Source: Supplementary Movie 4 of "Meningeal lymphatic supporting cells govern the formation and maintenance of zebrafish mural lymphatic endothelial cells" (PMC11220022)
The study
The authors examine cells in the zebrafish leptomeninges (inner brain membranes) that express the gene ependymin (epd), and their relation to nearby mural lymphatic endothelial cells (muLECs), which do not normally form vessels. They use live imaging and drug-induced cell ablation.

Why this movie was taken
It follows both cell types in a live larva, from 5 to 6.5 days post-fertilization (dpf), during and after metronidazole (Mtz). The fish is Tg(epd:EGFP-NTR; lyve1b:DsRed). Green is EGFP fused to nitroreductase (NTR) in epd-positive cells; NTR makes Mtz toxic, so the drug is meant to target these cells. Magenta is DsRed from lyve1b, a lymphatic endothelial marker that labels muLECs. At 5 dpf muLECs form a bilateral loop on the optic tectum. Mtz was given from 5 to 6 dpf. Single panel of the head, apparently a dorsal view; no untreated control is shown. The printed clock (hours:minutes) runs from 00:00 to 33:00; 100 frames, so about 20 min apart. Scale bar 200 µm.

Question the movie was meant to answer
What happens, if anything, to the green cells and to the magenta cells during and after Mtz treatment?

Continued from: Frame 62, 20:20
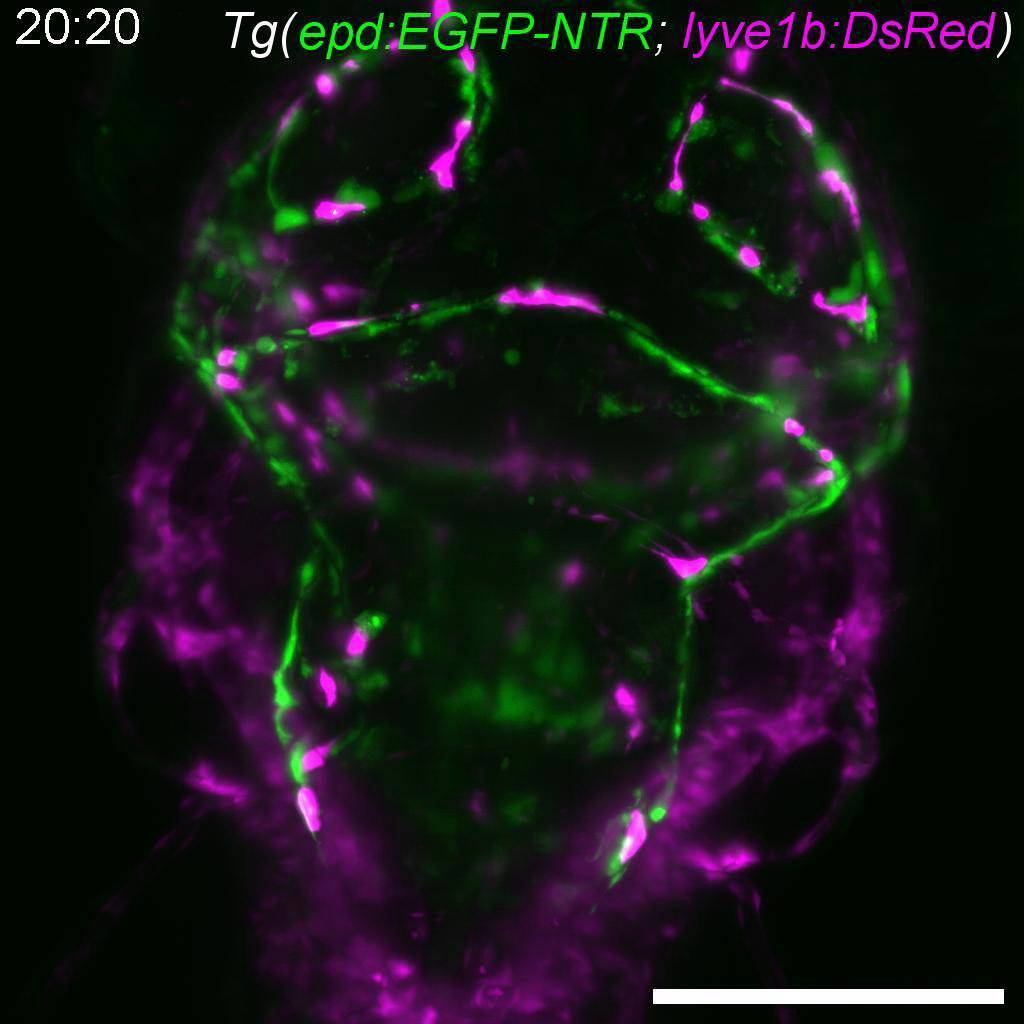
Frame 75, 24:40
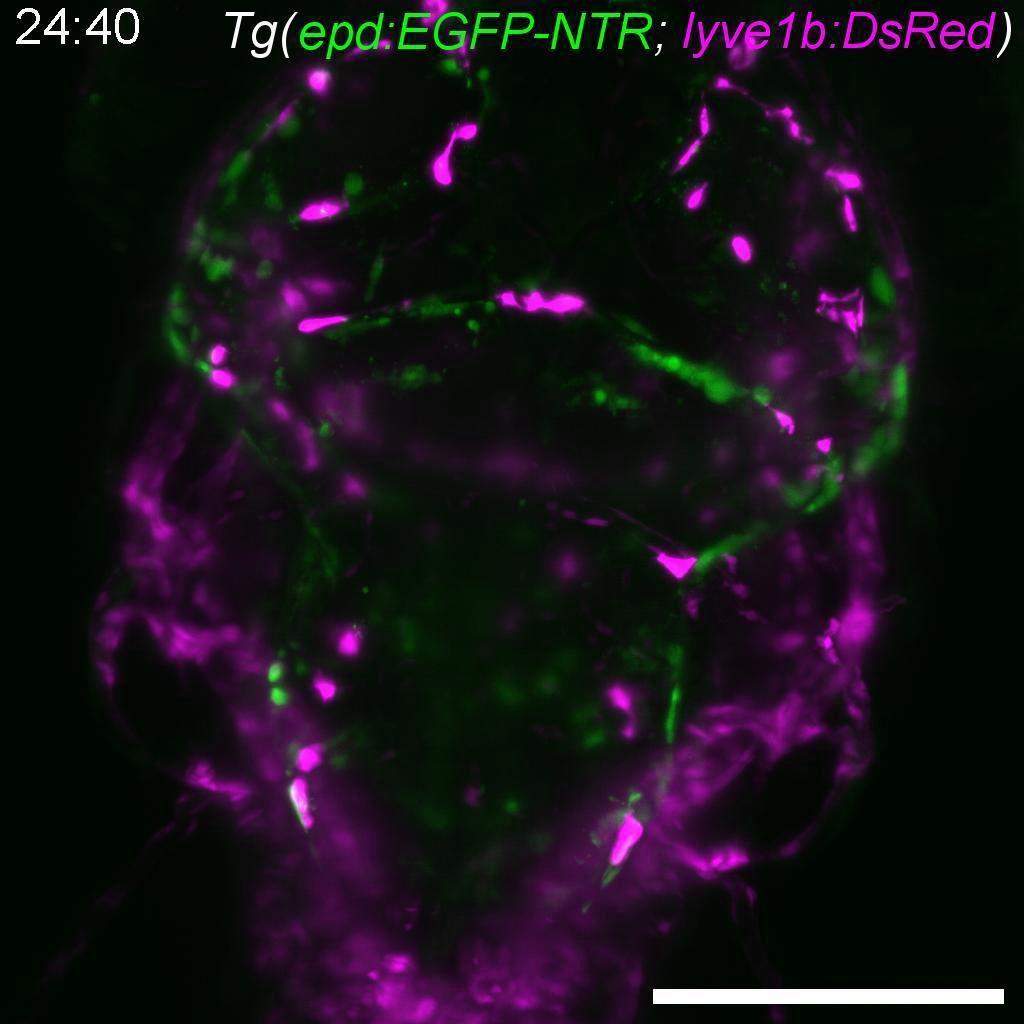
The last well-organised epd strands are now failing, so the resistance I suggested in the midline chain was a delay. Its persistent strand thickens and shortens into a lumpy, blurred segment, probably as the cells retract and swell. The strand turning from the tectal margin toward the hindbrain stays continuous until 23:20, then breaks by 24:00. One hindbrain-edge strand is reduced to two small balls, and epd cells beside the inner-loop muLECs are down to specks. If Mtz was removed near 24:00, cells already committed to die could keep disappearing.

Most muLECs outlast these neighbours, so they do not need epd cells for short-term survival. They do keep losing their form: inner-loop cells stand as isolated ovals, an outer-loop process becomes beaded, the midline pair turns scalloped, and a muLEC at the rear of one loop becomes a ragged, hollow-looking mesh, possibly degenerating. Peripheral lyve1b vessels remain broadly intact, consistent with a local loss of support, though bystander injury would be local too.

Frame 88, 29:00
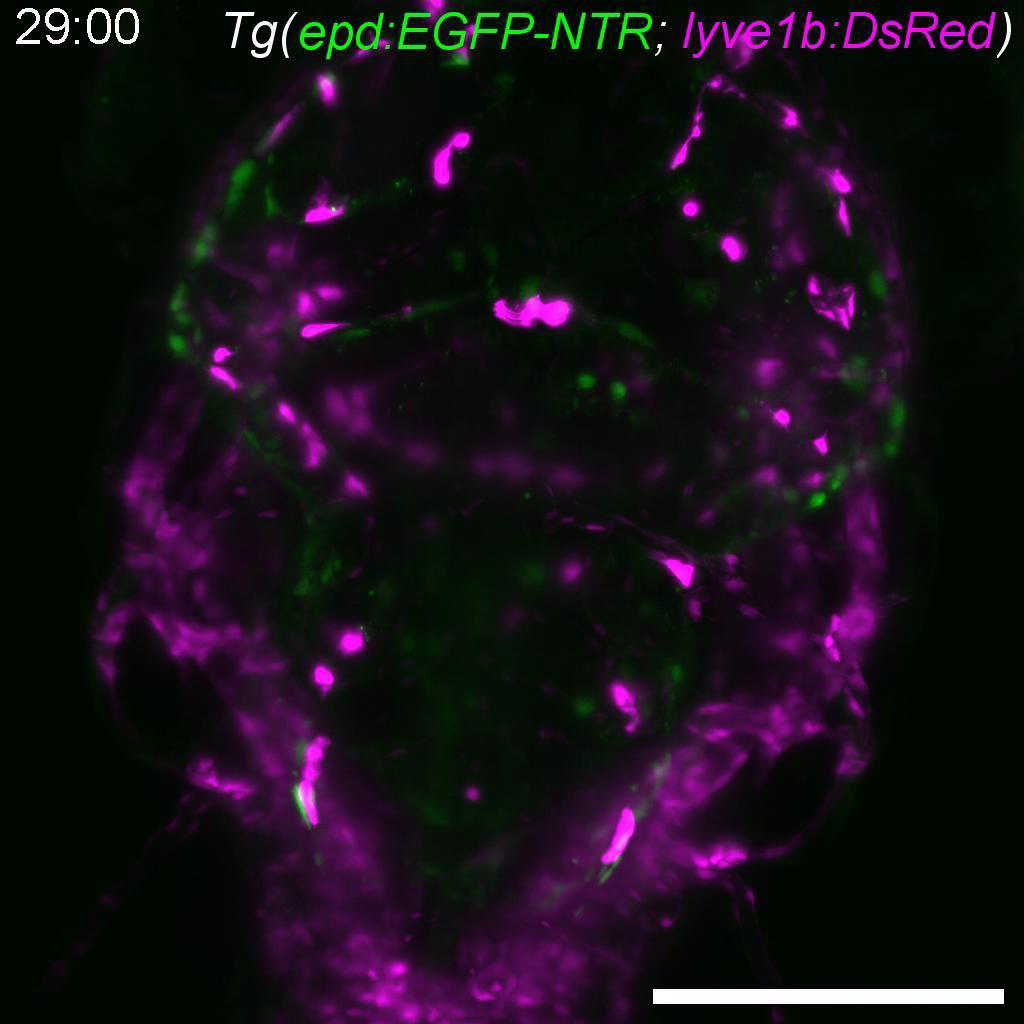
The epd cells keep dying after Mtz should have been withdrawn near 24:00, as expected if NTR-generated damage has already committed them. The swollen midline-chain strand shows the sequence: by 25:00 it breaks, one remnant retracts its process between 26:00 and 27:00, persists as a smooth ball to 28:20, and is gone by 29:00. That slow rounding followed by abrupt loss suggests detachment, then lysis or engulfment, though no phagocyte is labelled. Only faint epd segments still flank the midline pair. The strand toward the hindbrain fades by 26:40, and the hindbrain-edge strand and its last small balls largely disappear by 27:40. Lateral tectal remnants survive.

The muLECs still mostly persist, but an inner-loop cell and one beside the lost strand round into balls, consistent with delayed loss of support. The small midline hindbrain muLEC also condenses from a dim, ragged body into a compact round one by 29:00, which may be a step toward death. The ragged tectal muLEC survives, so it is not disintegrating quickly. The hindmost muLECs remain elongated beside residual epd signal, a suggestive correlation, not proof of dependence. The midline pair's sudden thickening at 29:00 carries motion streaks, so its apparent contraction needs confirmation.

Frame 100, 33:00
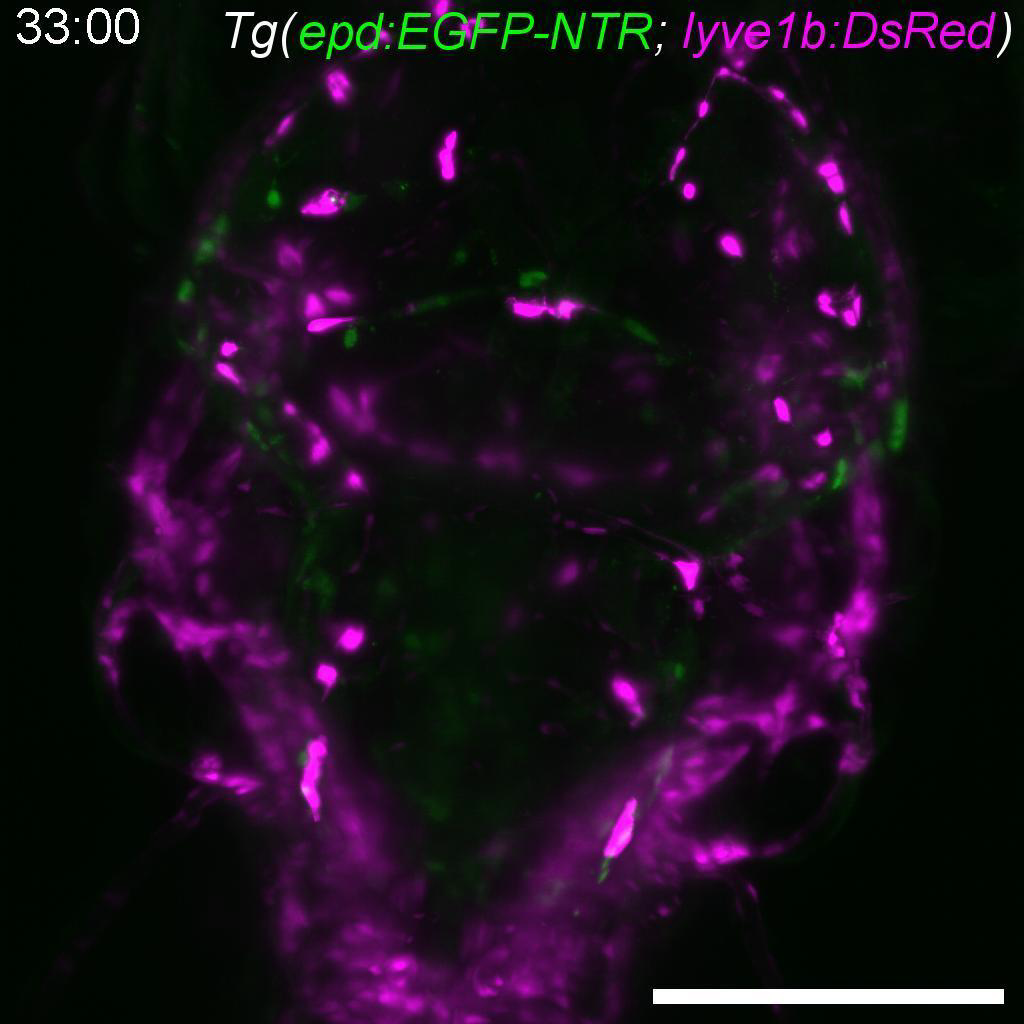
The epd lining keeps declining nine hours after Mtz should have been removed, though slowly. Two rounded epd bodies behind the midline pair, the last of the granular cluster there, vanish by 29:40, and lateral tectal remnants become fewer and dimmer. Faint epd segments still flank the midline pair.

The small midline hindbrain muLEC persists as a ball to 30:20, is absent by 31:00 and does not return while neighbouring muLECs stay sharp, making it the strongest candidate for muLEC death. The ragged muLEC condenses into bright lobes around a hollow, perhaps through degeneration. The midline pair returns to its thin, scalloped form, so its contraction at 29:00 was motion blur. The muLEC at the rear of one tectal loop still carries the epd speck it has held since about 18:00, now ringed by its own signal as if in a vacuole; travelling with the cell for so long favours uptake or attachment over chance overlap.

Most muLECs therefore survive as short, isolated cells after most epd cells are lost, with no clear rebuilding of the loops. This fits epd cells maintaining muLEC shape and continuity. In another study, Mtz left muLECs in place in larvae lacking NTR (PMC12047863), which argues against a direct drug effect, but this movie has no such control.

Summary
Epd-positive leptomeningeal cells line the larval brain, and muLECs run along them as chains of single lymphatic endothelial cells. At 00:00 both populations are extended and closely paired. NTR should convert Mtz into a toxic product inside epd cells, and their response is slow and staged. They keep their architecture to 02:20, round up and turn lumpy by 05:00, and break up locally by 13:40, yet the bright epd area stays near or above its starting level to 14:40. It then falls to about half by 20:00, a sixth by 24:00 and a few per cent by 33:00. Loss continues after the planned end of Mtz near 24:00, probably because damaged cells were already committed to die.

Some muLECs start to shorten within the first two to three hours. They separate by 13:40, and stand as isolated ovals and balls by 24:40. Their median length-to-width ratio falls from about 2.8 in the first three hours to 2.2 by 09:20–11:40 and 1.7 near the end. Most survive to 33:00, and the loops show no clear rebuilding. Epd cells probably supply adhesion, matrix or growth signals that keep muLECs extended and joined, since peripheral lyve1b vessels broadly keep their pattern.

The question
The movie answers this partly. It clearly shows that most epd cells are lost: compare 00:00, 13:40, 24:40 and 33:00. It also shows that muLECs lose their elongated form and chain continuity, while most remain as DsRed-positive cells at 33:00. Death of muLECs is less certain: the small midline hindbrain cell, which condenses to a ball, is present at 30:20 and is absent from 31:00, is the best candidate. DsRed is long-lived, so bright cells may still be unhealthy, and focus shifts affect counts of deeper cells.

The order of events fits muLECs depending on epd cells, but this movie alone cannot prove it, because it has no NTR-negative or untreated fish. Other evidence narrows the alternatives. In an independent study, epd-cell ablation from 5 to 7 dpf caused loss and mislocalization of muLECs, while NTR-negative larvae given Mtz kept theirs (PMC12047863), and reduced Mtz did not spread between cells in culture (PMC8215503). In the paper's movie of younger larvae without Mtz, imaged at the same 20-minute interval, epd signal rises for about 46 hours, so repeated imaging alone need not destroy these cells, though stage and reporter differ. In the younger Mtz-treated larva, epd signal starts to recover only about a day after withdrawal, so nine hours here is probably too short to test regrowth.

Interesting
First, one hindmost muLEC shortens steadily from about 57 µm at 00:00 to 47 µm at 02:20 and 37 µm at 05:00, then holds, while epd cells are uninjured or only beginning to round. It may respond to lost tension or signalling before epd cells die, or to drug or handling. I am confident of the timing in this cell and unsure of the cause. Membrane and calcium reporters in muLECs, with a death sensor in epd cells and Mtz-only controls, would test this.

Second, a muLEC at the rear of one tectal loop acquires an epd speck at its margin by 17:40, and the speck then travels with it to 33:00, when it sits in a ring of DsRed. As muLECs are scavengers, it may have engulfed epd debris; a speck stuck to its surface or an autofluorescent granule remains possible. My confidence is moderate. High-resolution z-stacks with a lysosomal marker, plus labelled macrophages and microglia, would distinguish these.

Third, after their early shortening the hindmost muLECs stay two to three times as long as wide beside residual epd signal, while muLECs further forward in the hindbrain and on the tectum become compact. Local support may preserve shape, or these cells may be intrinsically hardier; by 33:00 the epd remnant beside one has almost gone, too late to see its effect. I am fairly sure of the association only. Laser ablation of individual epd cells, followed by testing whether local Vegfc restores nearby muLECs, would separate these explanations.

